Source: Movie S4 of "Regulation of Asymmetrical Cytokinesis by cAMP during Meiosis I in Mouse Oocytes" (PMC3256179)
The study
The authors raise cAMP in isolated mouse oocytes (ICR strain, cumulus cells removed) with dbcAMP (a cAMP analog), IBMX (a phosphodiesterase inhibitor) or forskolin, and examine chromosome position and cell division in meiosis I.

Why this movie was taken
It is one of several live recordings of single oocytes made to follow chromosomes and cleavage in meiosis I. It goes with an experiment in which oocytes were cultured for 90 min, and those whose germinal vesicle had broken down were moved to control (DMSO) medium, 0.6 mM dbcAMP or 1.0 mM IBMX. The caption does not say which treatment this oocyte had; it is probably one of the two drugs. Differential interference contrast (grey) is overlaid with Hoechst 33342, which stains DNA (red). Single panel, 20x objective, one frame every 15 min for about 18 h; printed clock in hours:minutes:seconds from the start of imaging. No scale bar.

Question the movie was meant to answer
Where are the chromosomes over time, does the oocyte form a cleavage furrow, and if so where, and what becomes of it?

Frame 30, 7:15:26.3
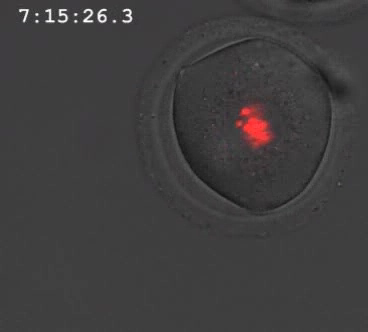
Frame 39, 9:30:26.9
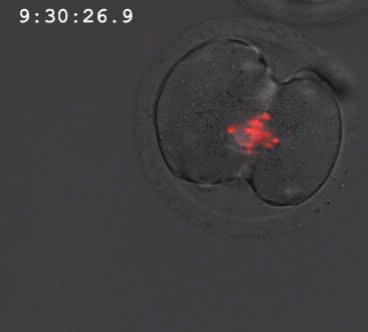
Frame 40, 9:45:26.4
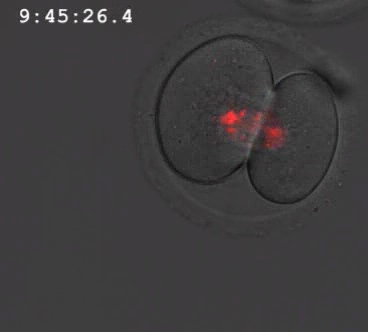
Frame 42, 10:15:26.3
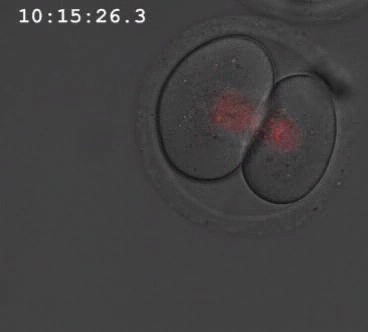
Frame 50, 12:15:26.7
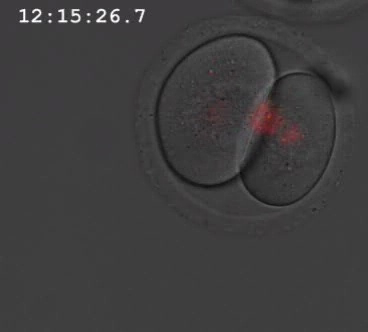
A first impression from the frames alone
Anaphase I runs from unmigrated central chromosomes and cleaves the oocyte near its middle. Seen: a bar-like chromosome array stays within a few micrometres of the centre until 9:15. A two-sided furrow then cuts roughly in its plane and gives two large lobes instead of a polar body. Established: mouse oocytes normally move the spindle to the cortex before anaphase, and a centrally completed anaphase can give near-symmetric cleavage. Inference: anaphase entry was not held back by failed migration, so the cell-cycle clock and positioning can come apart after nuclear breakdown. The cytoplasm also seems able to build a full furrow wherever the midzone lies, without a chromatin-polarised cortex.

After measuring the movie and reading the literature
Egg with unmoved chromosomes splits near its middle
A mouse egg cell whose chromosomes stayed in the centre instead of moving to the edge still began to separate them and pinched into two large, somewhat unequal parts, but the cut later came undone; the source paper already reports this for this very cell.

A mouse oocyte normally carries its first meiotic spindle to the cell edge before separating its chromosomes, so that only a small polar body is lost. In this one oocyte that journey did not happen. The chromosomes lay within 0.08 radii of the cell centre in every sampled frame from 1:00 to 9:00, and 0.12 radii away at 9:15, by then a compact bar. At 9:30 they were separating and the cell was indented on two opposite sides; by 9:45 an interface crossed it. The line joining the indentations ran within about 5 degrees and 0.03 radii of the plate at 9:15. The observation is confirmed.

Some measurements narrow it. The parts were unequal: the smaller took 0.38-0.40 of the area, and the paper's furrow index is 1.4-1.5. The furrow was not completed: chromosome material lay on the interface and the cell was single again by 12:30.

In the other movies, S2 repeats the pattern (1 of 4), with a plate 0.15 radii off centre and a smaller lobe of 0.42. In S1, S3 and S5 (3 of 4) chromosomes 0.58-0.70 radii off centre go with lobes of 0.08-0.14. However, S4 and S2 also started with more central chromosomes, so starting position and blocked travel are not separated by these five chosen cells. The paper's controls, which move to about half their starting distance by 8 hours, are the better evidence.

The source paper reports all of this, with this cell: Fig 3D and Fig 5A. Controls had no abnormal furrows, the drug groups 40-44%, and every abnormal furrow came with misplaced chromosomes. H-89 abolishes the 2-cell class; blocking myosin produces it. The authors also state that furrows began with central or cortical chromosomes, so a polarised cortex helps but is not essential.

That anaphase does not wait for migration fits this cell, but was published earlier: Spire1/2 depletion blocks positioning and leaves anaphase timing unchanged (PMC3128265). Most of those oocytes made no furrow, so the cytoplasm cannot always build one. Later work shows central anaphase giving two-sided, near-symmetric cleavage, though many central spindles move after anaphase onset (PMC6168559).

Untested here: treatment, depth, spindle, midzone and actin. A drug group is likely, since the index falls below the control minimum of 1.68. The finding is real, and it is the paper's main result rather than an overlooked one.

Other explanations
1. Plate really cortical, above or below the plane: about 0.04. Against: chromosomes, outline and both indentations share a focal plane; a cortical midzone furrows first on its near side (PMC6168559). For: single plane, 15 min interval.
2. Centrally placed nucleus from the start rather than a drug-blocked migration: about 0.15 as the main cause. For: D0 is the largest in R units of the five movies. Against: control Dt/D0 falls to about 0.5 by 8 h (Fig 5B); here DA/D0 is 0.89 at 9:15, outside the control maximum of 0.70.
3. Control or spontaneously symmetric oocyte: about 0.1. Against: control minimum DL/DS 1.68 and 0% abnormal in 53-55 controls. For: treatment not stated.
4. DMSO solvent: about 0.03. DMSO is reported to give symmetric oocyte divisions (PMC4074394, abstract opening only), but the source's post-GVBD controls carried the highest DMSO used and show no 2-cell class (Fig 2B).
5. Furrow placed by cell shape or the debris at the upper right: about 0.05. For: one indentation is near it. Against: the other is opposite, and the chord follows the plate.
6. Fragmentation rather than cytokinesis: about 0.02; chromosome groups lie either side of the interface.

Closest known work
PMC3256179 (source, opened): same cell, same measurements, same conclusion; nothing of the finding is left as new.
PMC6168559, Wei 2018 (opened by passages): oocytes in ML-7 or Y-27632 that complete anaphase at the centre without migrating cleave near-symmetrically; 6 central spindles furrowed two surfaces almost simultaneously. Same geometry; different drugs, spindle imaged. It adds that many central spindles still migrate after anaphase onset (17 of 27 ML-7, 43 of 64 Y-27632), so central anaphase does not always give a central cut.
PMC3128265, Pfender 2011 (opened by passages): Spire1/2 depletion blocks spindle positioning without changing efficiency or timing of anaphase; denser actin network gives symmetric division. The clock/position split is thus already published; differs in that 68% of the depleted oocytes formed no furrow, which limits 'the cytoplasm can build a furrow anywhere'.
PMC4074394 (not opened, abstract opening): DMSO, 2-cell-like oocytes without actin cap or spindle migration.

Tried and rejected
Automatic lobe outlines in frames 39 and 40 overlapped or cut the lobes and were discarded as areas; frame 39 served only for the chord and far edges. Later outlines overlap by 2-19 px, an error of up to roughly 10% in lobe width. Plate axis in frame 39 (14 deg) rejected because chromosomes were separating; axis in frame 37 (89 deg) is 18 deg off the later furrow, so the 5 deg match holds only for the last frame before it. Anaphase times (about 6:45 in S2, 9:30 here, 13:15 in S1) not used: one cell each, GVBD not timed. Repeated frames looked for, none found.

